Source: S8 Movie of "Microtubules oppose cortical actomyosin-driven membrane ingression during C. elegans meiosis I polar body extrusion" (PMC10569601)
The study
The authors film live C. elegans oocytes dissected out of the worm, and alter microtubule regulators to test how microtubules and the actomyosin cortex relate during the first meiotic division, when chromosomes are normally discarded into a small polar body.

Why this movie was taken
To look at the contractile ring, which belongs to the cortical actomyosin network near the oocyte chromosomes. Cyan is GFP-tagged NMY-2 (non-muscle myosin II); magenta is mCherry-tagged histone H2B (chromosomes). Six labelled panels: control and cls-2(or1948) (null for a CLASP protein) on top; klp-7(RNAi) (kinesin-13) and cls-2 with klp-7(RNAi) in the middle; zyg-9(RNAi) (chTOG) and cls-2 with zyg-9(RNAi) at the bottom. Each is a projection of all focal planes (16, 1 µm apart), rotated in Imaris towards an end-on view of the oocyte. The caption gives the stage as meiosis I anaphase B. Stacks were taken every 10 s; no clock is printed. A scale bar is drawn, but its length is not stated for the movie.

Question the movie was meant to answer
How does cortical myosin near the chromosomes behave over time in each genotype, and does it differ from control?

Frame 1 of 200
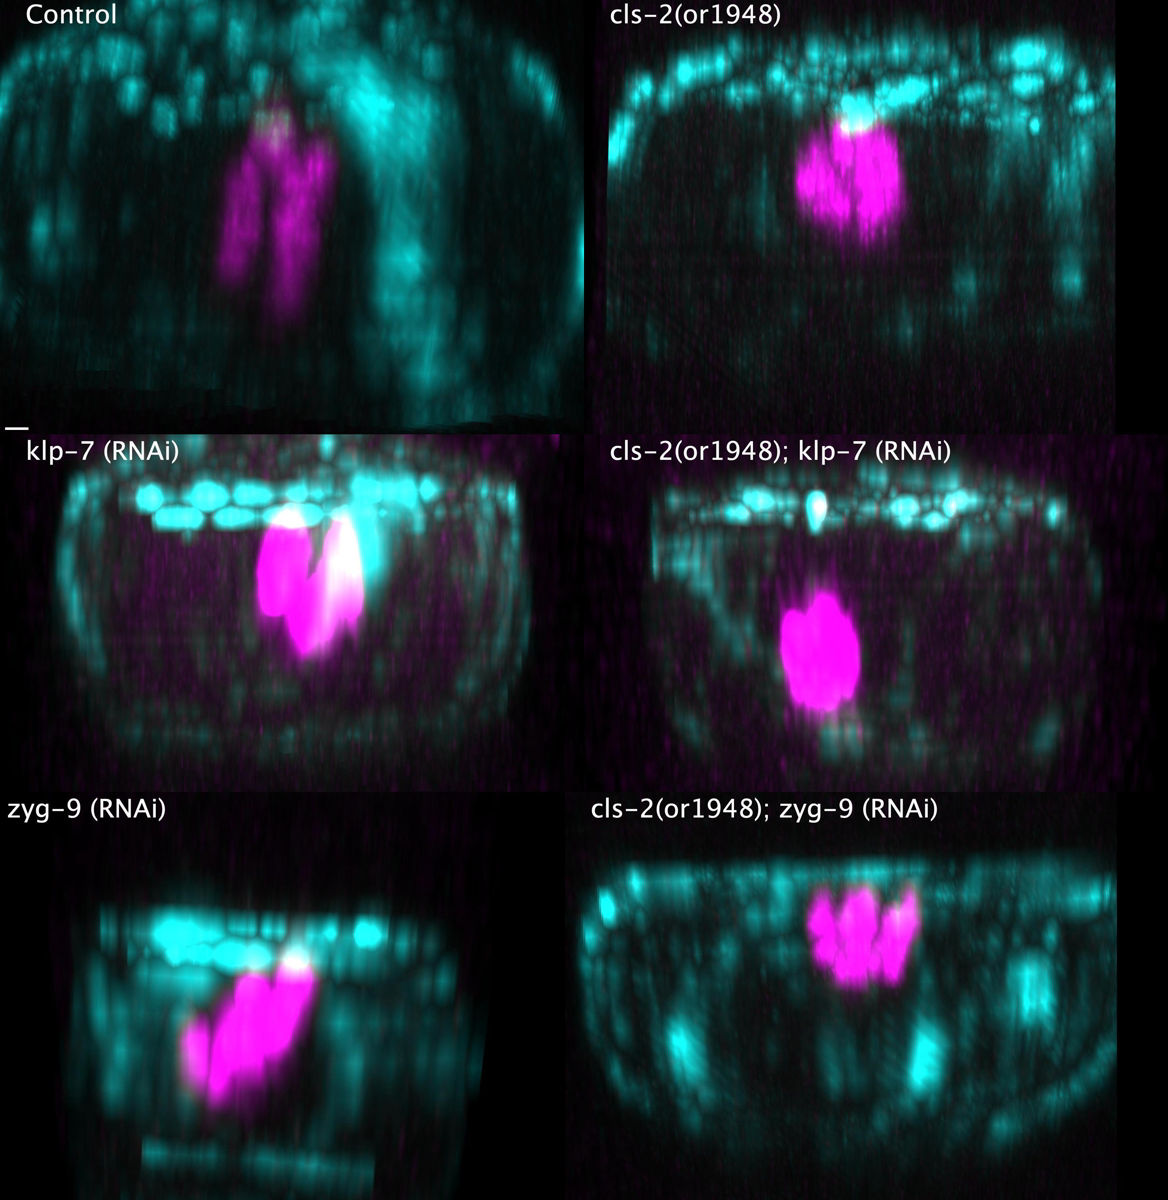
These oocytes are dividing very unequally: half the chromosomes should go into a tiny polar body while nearly all the cytoplasm stays behind. In normal C. elegans oocytes, NMY-2 foci first form a discontinuous ring around the outer end of the acentrosomal spindle, which then ingresses and closes between the separating chromosome sets [PMC7571700]. CLS-2 (CLASP) stabilises microtubules, ZYG-9 promotes their growth and KLP-7 disassembles them. Removing them singly or in pairs tests whether spindle or cortical microtubules shape this contractile response.

We look roughly along the oocyte's long axis at its chromosome-bearing pole, so a polar ring should appear face-on around the chromosomes. The bright patchy layer to one side of them is mainly the oocyte's near surface seen edge-on, and depth runs along the optical axis, stretching every shape.

Control chromosomes have split into two roughly parallel masses, consistent with anaphase, with a broad NMY-2 band on one side only, probably one side of a forming ring. The klp-7 chromosomes form a V, still joined at one end. The cls-2 mass is compact, the zyg-9 mass is oblique with a small side lobe, and cls-2; zyg-9 chromosomes are clustered lobes. The cls-2; klp-7 chromosomes form one undivided oval, with a myosin arc beginning on one side. No oocyte shows a closed ring yet.

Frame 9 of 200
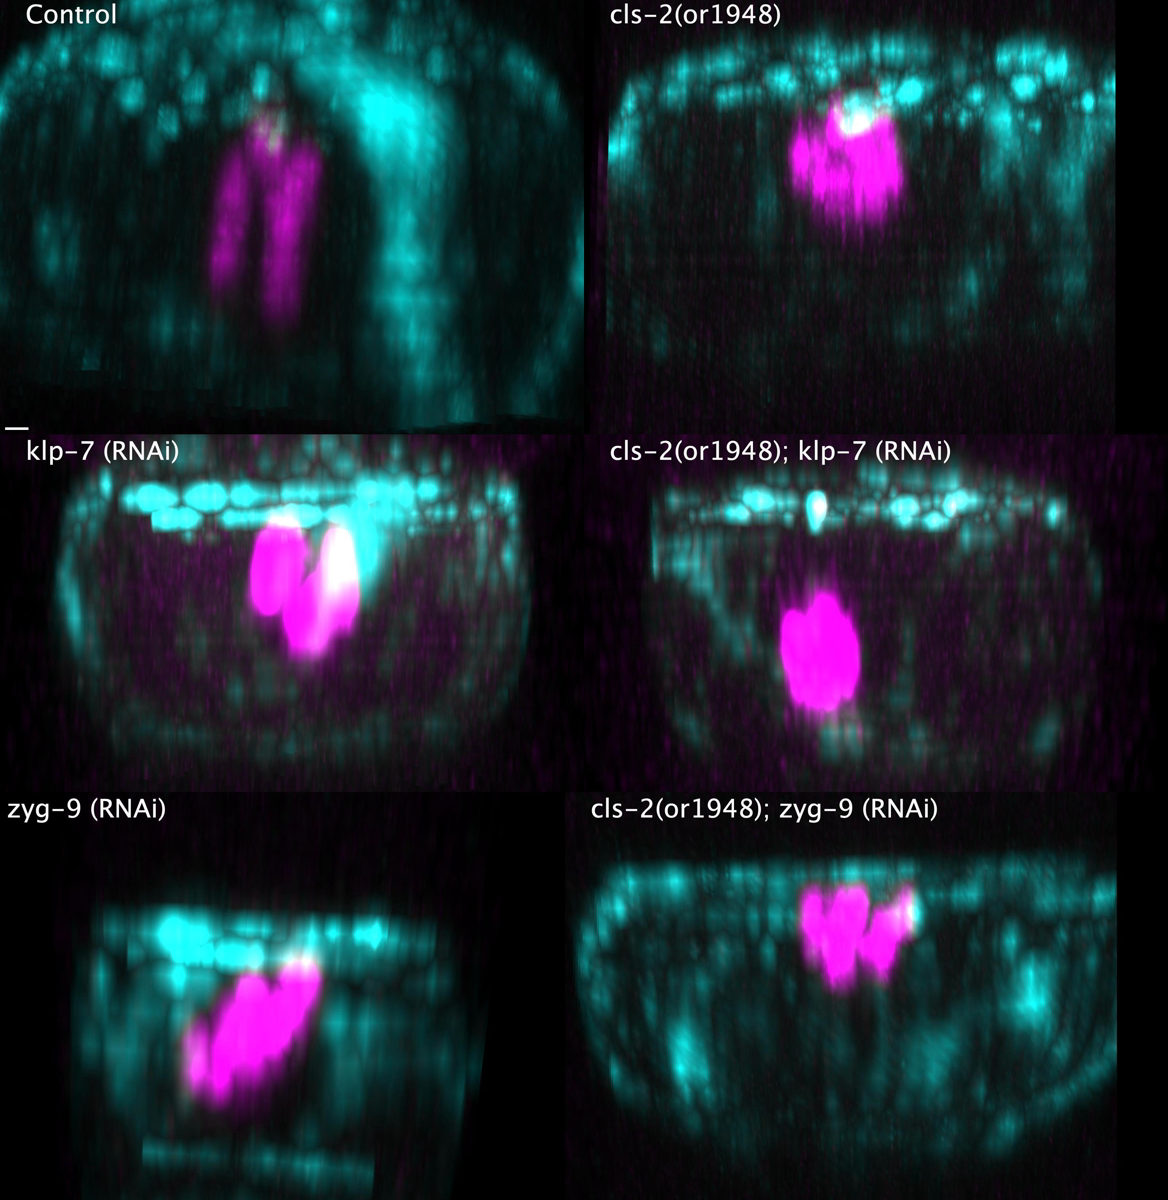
Cortical myosin is already turning over in several oocytes, but nowhere has it organised into a closed ring. The clearest change is in cls-2; zyg-9. One NMY-2 patch well away from the chromosomes dims and spreads over two successive stacks, while myosin signal brightens against the outer edge of the chromosome cluster. The cleft between that outer lobe and the rest deepens. Local loss and gain like this fits actomyosin foci assembling and dispersing, as they do in other contractile cortices. The new signal could be early ring myosin or simply a passing focus, and the cleft need not mean two sets are segregating.

In cls-2, cortical foci rearrange and the still compact chromosome mass sits slightly nearer the oocyte's near surface. The control's broad NMY-2 band persists with a sharper inner edge beside two better resolved chromosome sets, supporting an early ring side or furrow. The klp-7 arms spread slightly but stay joined at their base. The zyg-9 oocyte barely changes. The cls-2; klp-7 panel still shows its first stack, so its stillness says nothing about its cortex.

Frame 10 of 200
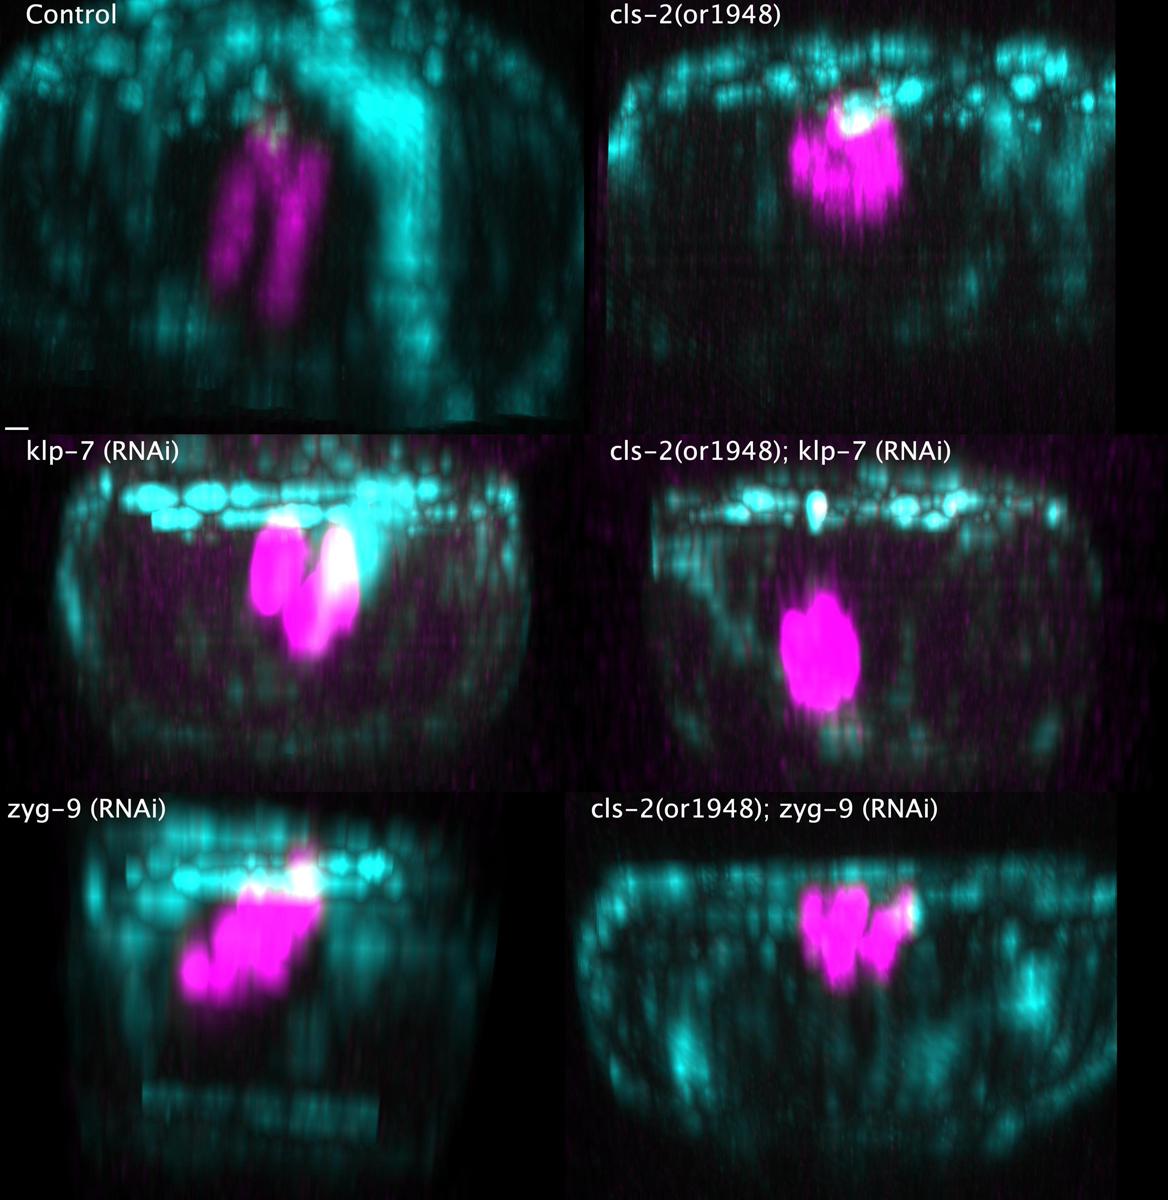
The control's contractile myosin is probably compacting. The broad NMY-2 band beside the chromosomes narrows and gains a sharper outer edge, as expected if cortical flow or local recruitment gathers filaments into a furrow. Its two chromosome sets stay roughly parallel, with no clear further separation, and only one side of any ring is evident.

In zyg-9, the whole oocyte shifts along the optical axis between two stacks: near surface and chromosomes move together, and the distance between them stays the same. More of the near surface therefore comes into view as a row of myosin overlapping one end of the chromosome mass. The apparent gathering of myosin toward the chromosomes is not evidence of redistribution, although fading of the bright patch to one side could be real turnover. The mass remains oblique and lobed, without two clear sets.

The other four oocytes show no new stack here, so their stillness says nothing about cortical dynamics.

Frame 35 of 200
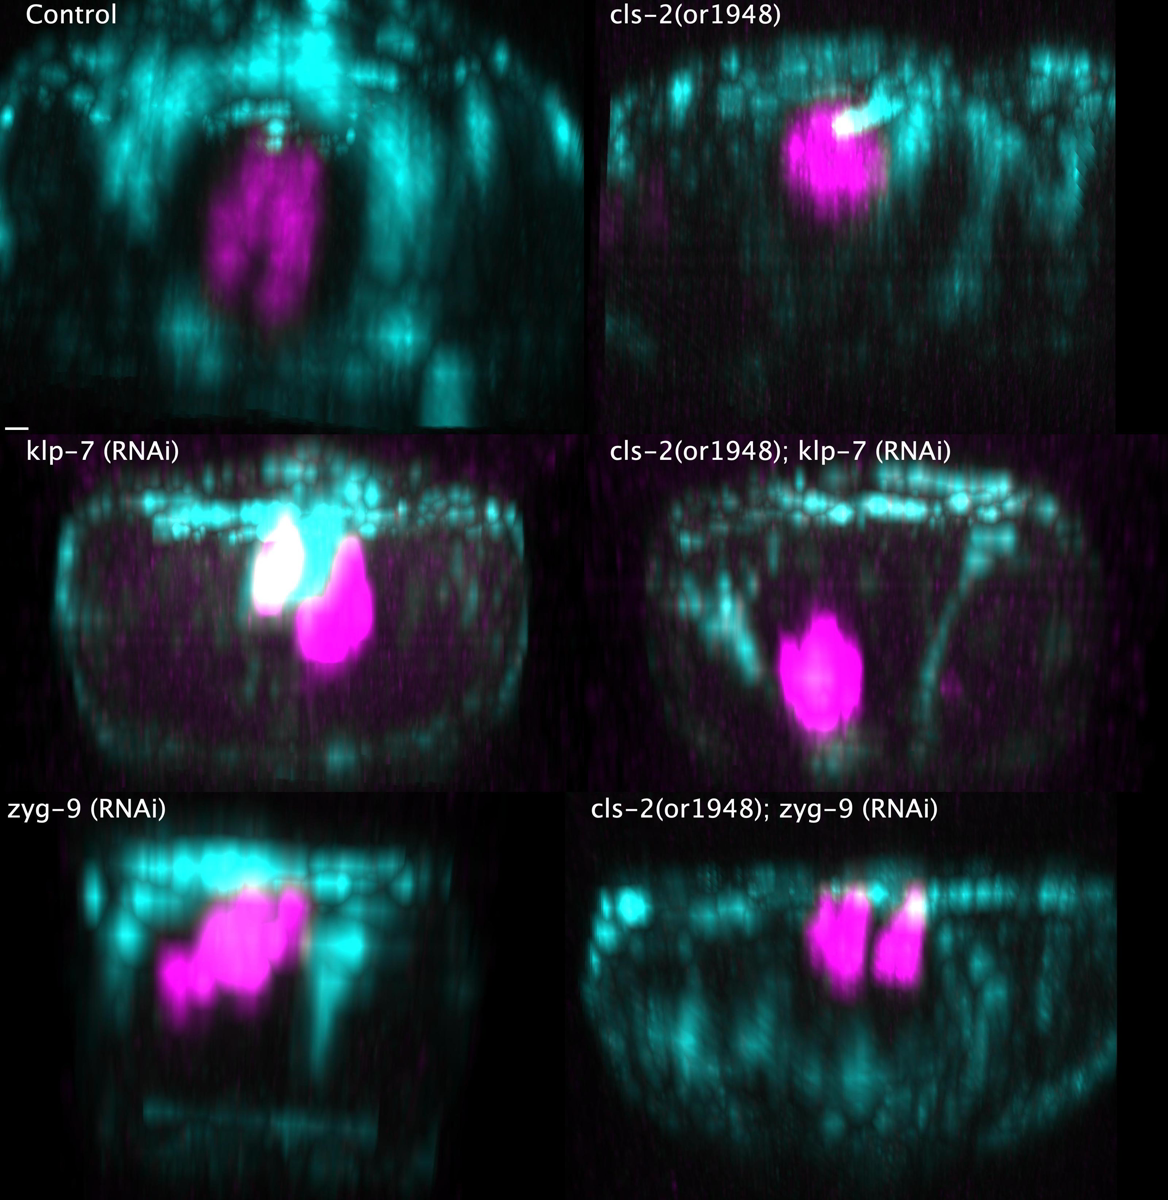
Contractile myosin is now gathering around the chromosomes in control, as expected for ring assembly. The one-sided NMY-2 band dims while a matching band appears on the other side, so myosin arches around both chromosome sets and flanks them at about twice their combined width, though a closed ring is not resolved.

In klp-7, the bright NMY-2 mass moves from beside one chromosome arm, through the gap, to overlap the other, and the arms lose their visible connection. A furrow may be sweeping past one set, but projection cannot show whether myosin encircles or cuts between them.

In cls-2; klp-7, myosin arcs strengthen on both sides of the undivided chromosomes. Seen end-on, these are probably two sides of a large incomplete ring, or furrows near the pole; extra furrowing is known in cls-2 mutants [PMC7571700]. In cls-2, foci merge into a short bar over the compact chromosomes and faint streaks appear around them. A wedge extends beside the zyg-9 chromosomes. In cls-2; zyg-9, the outer lobe separates, the gap then narrows slightly, and the distant patches disperse without a ring.

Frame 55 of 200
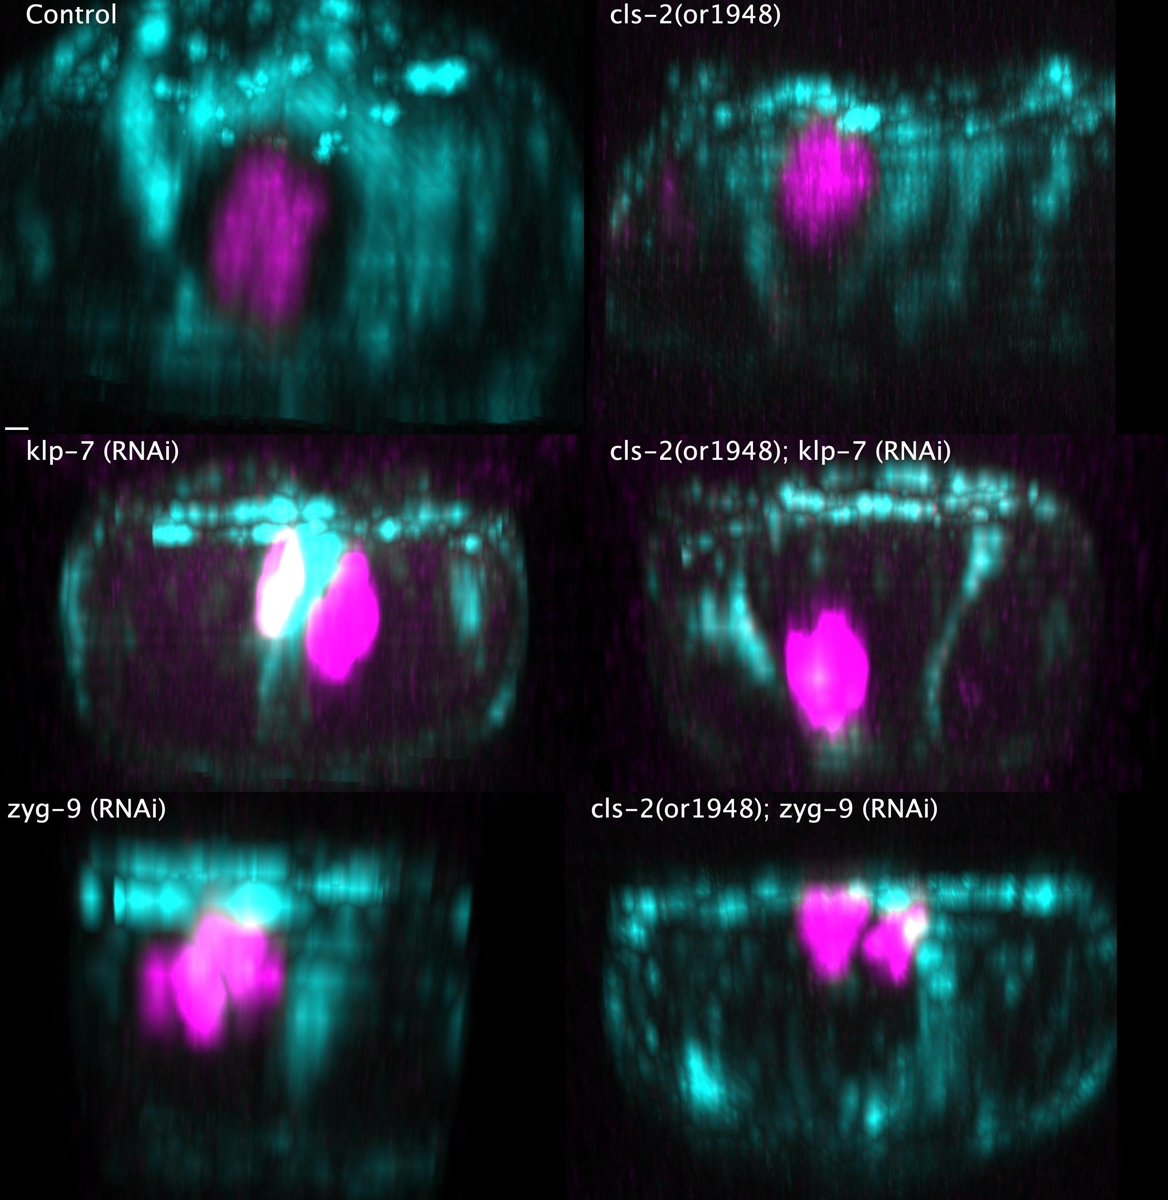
Contractile myosin is reorganising rather than closing evenly around the chromosomes. In control, the strong NMY-2 cap over the near surface breaks into foci, while one flanking band sharpens and the other broadens. The two chromosome sets become harder to resolve, probably from a change in viewing overlap as they separate along our line of sight rather than rejoining. This looks like an intermediate network, with ring closure still unproven.

In klp-7, the myosin mass narrows into a wedge between the chromosome sets, and a fainter tail extends past them in depth. That supports ingression between the sets, though overlap in depth could mimic it.

In zyg-9, myosin condenses into a bright focus against the chromosomes, which become multilobed and cleft as the side wedge grows diffuse. In cls-2; zyg-9, NMY-2 builds along the outer lobe's far edge and then extends away from it along the optical axis. In cls-2, the bar shortens, the near surface dips and streaks strengthen beside the single mass. The cls-2; klp-7 arcs look much the same, but only one new stack is shown, too little to call them stable.

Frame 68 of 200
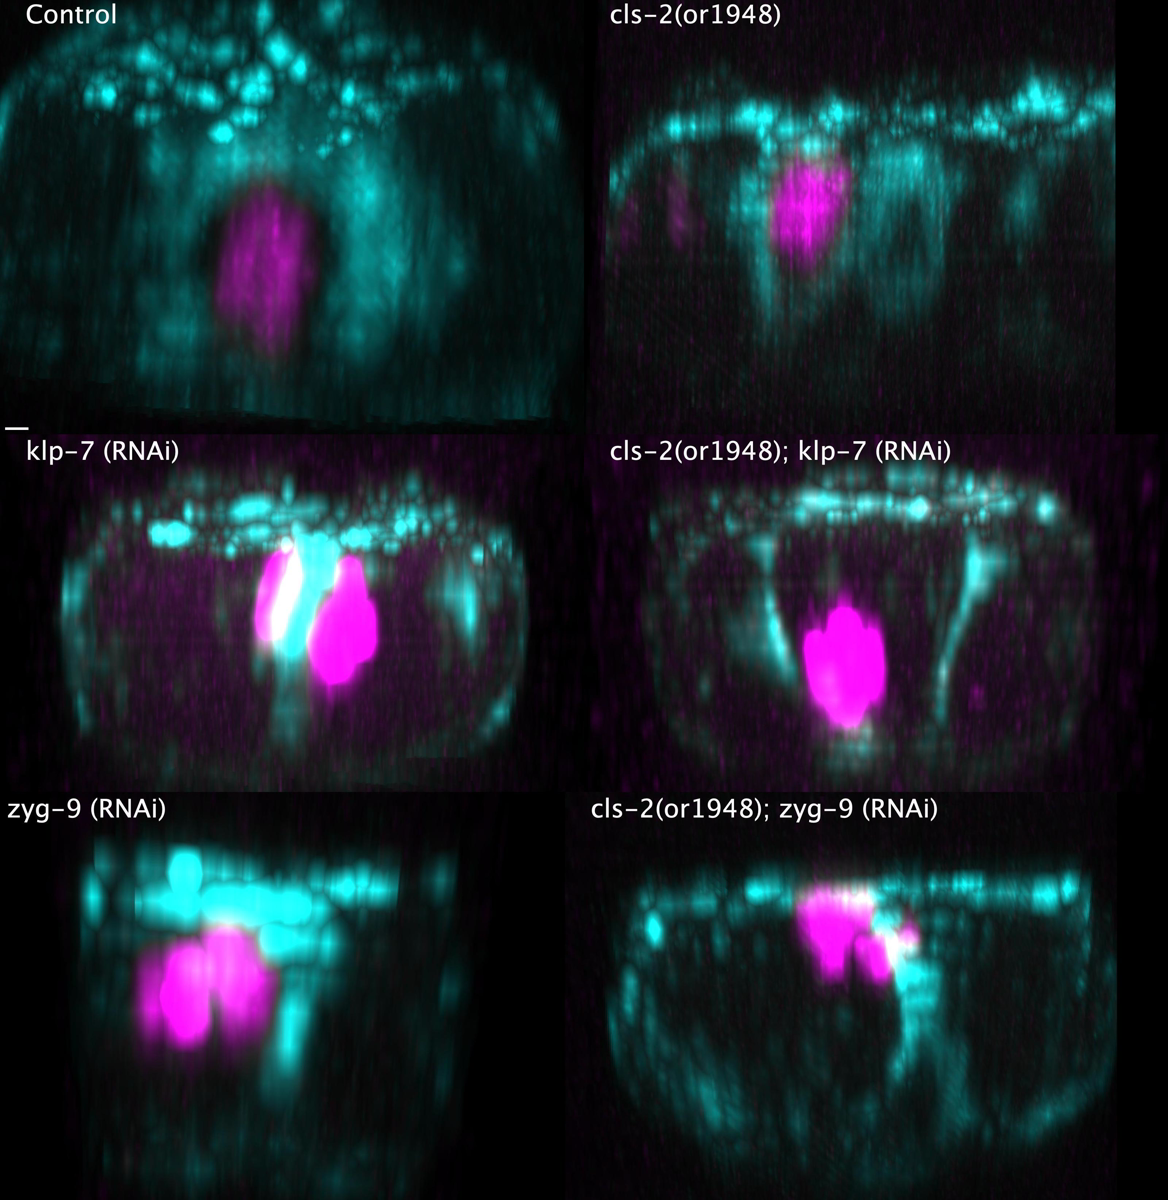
Contractile myosin is drawing in around the control chromosomes, as expected for a ring tightening from a broad band. One sharp flanking NMY-2 band fades first; the opposite band then condenses and moves inward, leaving a diffuse halo on both sides of a chromosome mass that itself narrows by about a fifth. The two flanks come nearly a fifth closer together. The outer cortex dims, which suggests myosin is gathering centrally, though bleaching may contribute and closure is unproven.

The cls-2 oocyte loses scattered streaks while myosin consolidates into an arch around a dark gap beside the chromosomes, so a ring-like structure may be forming off-centre. In cls-2; zyg-9, NMY-2 becomes a curved band running away from the outer lobe, which it increasingly overlaps as that lobe draws back toward the cluster. This could be a furrow pressing on chromosomes that have not cleanly segregated.

The klp-7 wedge persists more squarely between the two sets. In zyg-9, myosin thickens beside the chromosomes and its side wedge sharpens. One cls-2; klp-7 arc thins into a line joined to the near surface, so its partial ring is remodelling.

